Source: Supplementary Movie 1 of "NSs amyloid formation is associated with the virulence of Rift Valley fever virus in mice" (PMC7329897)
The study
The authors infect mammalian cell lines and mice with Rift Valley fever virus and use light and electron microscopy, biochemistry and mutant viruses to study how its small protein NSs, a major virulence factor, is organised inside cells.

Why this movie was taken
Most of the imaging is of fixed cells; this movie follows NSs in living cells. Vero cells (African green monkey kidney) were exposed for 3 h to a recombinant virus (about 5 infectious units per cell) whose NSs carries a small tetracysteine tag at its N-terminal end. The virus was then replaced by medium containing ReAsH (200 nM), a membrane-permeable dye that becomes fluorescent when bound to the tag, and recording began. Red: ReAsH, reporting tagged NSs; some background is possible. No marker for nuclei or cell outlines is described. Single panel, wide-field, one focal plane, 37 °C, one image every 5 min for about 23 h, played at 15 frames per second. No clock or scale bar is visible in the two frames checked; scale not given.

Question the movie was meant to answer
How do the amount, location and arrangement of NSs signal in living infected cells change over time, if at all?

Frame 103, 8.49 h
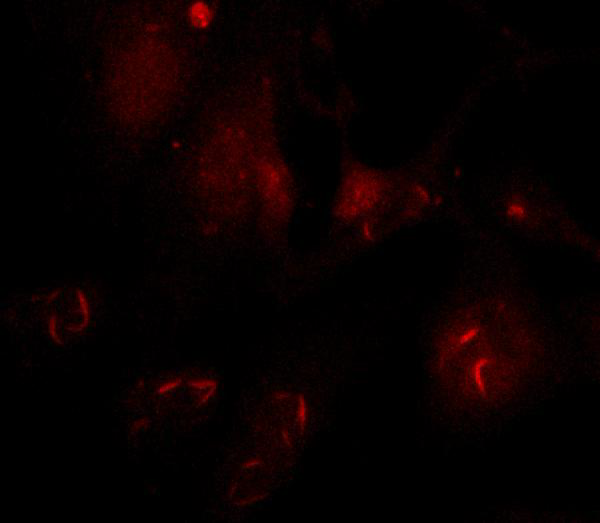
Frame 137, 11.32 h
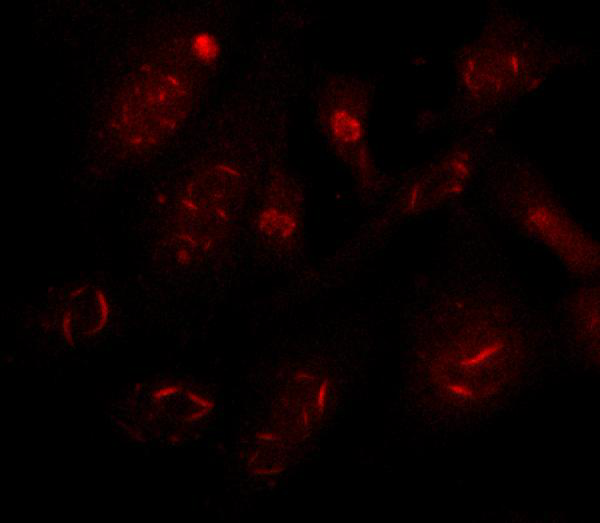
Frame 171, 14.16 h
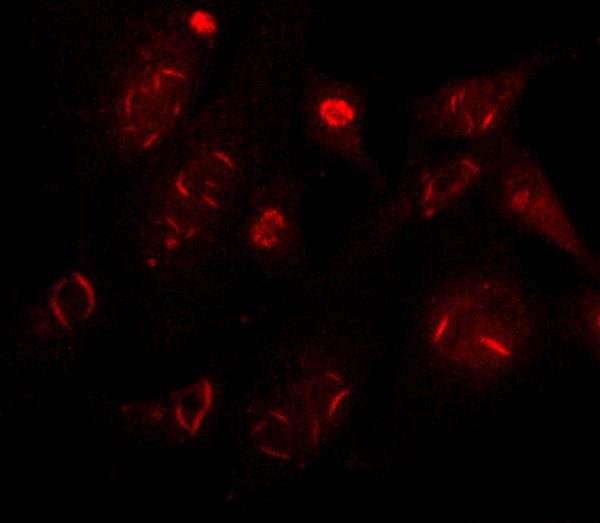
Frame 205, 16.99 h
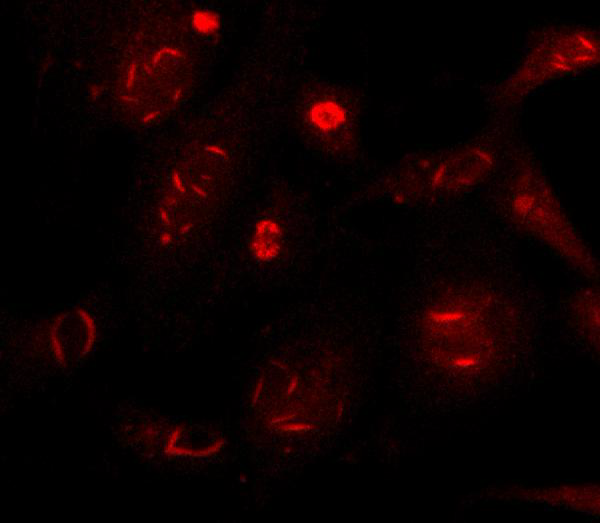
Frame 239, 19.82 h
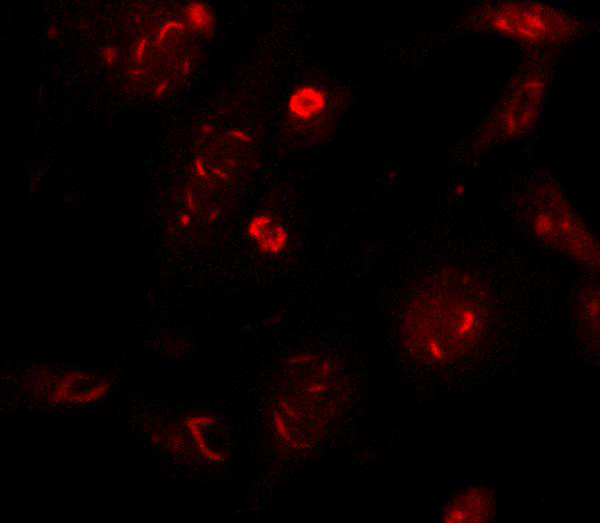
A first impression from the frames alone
Both daughters of an infected-culture mitosis pack NSs signal into dense lobed clusters or rings, not separate fibres. Seen: the sphere pinches near frame 78. Both daughters stay diffuse for about 2-3 h, then both condense signal into compact lobed bodies near frames 112-123. By the end one is a closed ring and the other a gapped coil, and they are among the brightest assemblies in the field. Most neighbours form separate rods or arcs. Known: circular NSs assemblies have been reported, and nuclei are rebuilt after mitosis. Inference: a small, newly reformed nucleus, early-G1 chromatin, inherited soluble NSs or exclusion by nucleoli may steer NSs into a mesh or shell. This would be a cell-cycle effect on polymer form. The two adjacent paired cells also resemble each other, so similarity within a lineage is worth testing, although their kinship is unknown. One division is only one independent event.

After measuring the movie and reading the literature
Sister cells pack viral protein into matching clumps
In the one division seen, an infected cell holding diffuse Rift Valley fever virus NSs signal without visible fibres divided, and about three to four hours later both daughters (2 of 2) packed the signal into one dense, lobed body with a dimmer centre; why they did so is untested.

What is missing comes first. There is one division, no nuclear or DNA marker, and no set of cells matched for nuclear size and NSs level. The appearance can be confirmed; its cause cannot.

Rift Valley fever virus NSs usually assembles as rods or arcs in the nucleus. One infected cell held bright diffuse NSs signal without visible rods, rounded and was split in two by frame 78. Both daughters stayed without rods at first. About 2.8-4.5 h after the split, both (2 of 2) resolved one compact, granular, lobed body. These bodies kept nearly the same diameter, about 30 pixels, while excess signal roughly doubled or tripled. The centre stayed dimmer than the rim, but not dark. The upper body saturates late, so 'closed ring' overstates it.

Against other cells the result is good but not clean. At frame 141 bright pixels filled 95% and 78% of their outline in the daughters, and 18-42% in 8 of 9 other tracked cells. The ninth, a bright diffuse cell with no division seen, reached 79%. It lacks a dense body: late in the movie, fixed-intensity bodies were 649-900 pixels in the daughters and at most 252 in the three others measured at frames 201 and 251. At frame 141 the lower daughter (290) was close to one neighbour (279). Two more cells become compact or ring-bearing late without a seen division.

I lean to assembly from a large diffuse pool in small new nuclei, but weakly. Diffuse signal before assembly was higher in the daughters (72-89) than in other cells (4-52), yet it did not predict compactness across nine cells, and the trend was opposite among non-daughters. Two undivided cells assembling at the same time made many separate rods. The paper also finds that aggregate number does not rise with NSs level. A post-mitotic effect, lobed nuclei, a cytosolic inclusion and ordinary variation all remain open. Death is unlikely, as both cells move and grow brighter bodies for over 12 h.

Dense closed rings and loops occur in fixed Vero nuclei in the same paper, and a later study counts 28% circular forms. Reviews link NSs to lobulated nuclei. The source pools filament number and length and, in the parts read, does not mention dividing cells. What is left as new is the live sequence through one division. It is a lead to test with a chromatin marker and many tracked divisions.

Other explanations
1) Post-mitotic chromatin or envelope specifically shapes the assembly (about 20%). For: both daughters of the one division do it, with the two largest fixed-threshold bodies among five cells measured late. Against: one event, confounded with size and signal; cell I matches Lo in outline. 
2) Lobulated nuclei from defective division, NSs following the lobes (about 15%). For: a review reports NSs-dependent lobulated nuclei and DNA bridges; Fig. 5e shows looped NSs in a lobed nucleus. Against: no DNA marker; no filaments visible before this division. 
3) Cytosolic perinuclear inclusion (about 15%). For: cytosolic NSs aggregates appear late and are globular; the daughters show no other rods. Against: one large central body, no void beside it. 
4) Ordinary variation in NSs form, sisters alike through shared infection history (about 10%). For: a closed dense NSs ring in a fixed Vero nucleus in Supplementary Fig. 1; other cells here compact or ring-bearing. Against: two of two daughters, the strongest bodies late. 
5) Dying cell or dye debris (about 3%). Against: continued motility, mostly steady area (U), 12 h growth. 
6) Focus, saturation or display artefact (about 2%). Against: body resolved before saturation, neighbours crisp.

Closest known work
Nearest, opened: PMC13012112 reports linear and circular NSs forms (72% vs 28% in infected VeroE6) and polygon-web meshes by 3D-SIM. Same: rings and meshes are ordinary NSs forms. Differs: my searches of it for mitosis and daughter terms gave nothing relevant (read in part); no lineage. 
PMC7329897 (source; opened): same movie; loops, rings, growth; no division reported in what was read. 
PMC4930582 (review, passages opened): NSs-dependent lobulated nuclei, DNA bridges, micronuclei, cell-cycle arrest, citing Mansuroglu and Baer (originals not opened). Differs: about segregation, not NSs form after division. 
PMC5601994 (passages opened): thick nuclear filaments, 1-2 per nucleus. 
PMC9698985 (passages opened): comma-shaped nuclear inclusions in mouse liver, fixed. 
PMC7680900 (abstract opening only): confinement tunes actin bundles, an analogy.
Left as new: only the live sequence of diffuse mother, division, then one dense body in each daughter, seen once.

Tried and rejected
Came out against my reading: (a) my first comparison left out cell I; including it, I equals Lo in outline (0.79 vs 0.78), so the earlier sister-pair chance estimate of 1/45 is withdrawn; (b) diffuse signal does not predict compactness (Spearman 0.28 in nine cells; -0.54 in seven non-daughters, neither significant); (c) texture onset does not separate daughters from A and B; (d) Supplementary Fig. 7: aggregate number does not rise with NSs level; (e) an open ring is not supported. 
Method limits: solidity late in the movie is 0.7-0.9 for single rods and it is threshold-dependent for C and I; some trackers drift (C, G, H); fixed-threshold sizes depend on brightness and were measured in five cells only. 
Could not be run: nuclear location, nuclear size, signal conservation (thickness changes; Lo overlaps B), kinship of D and E. Searches found no live report of NSs through division.

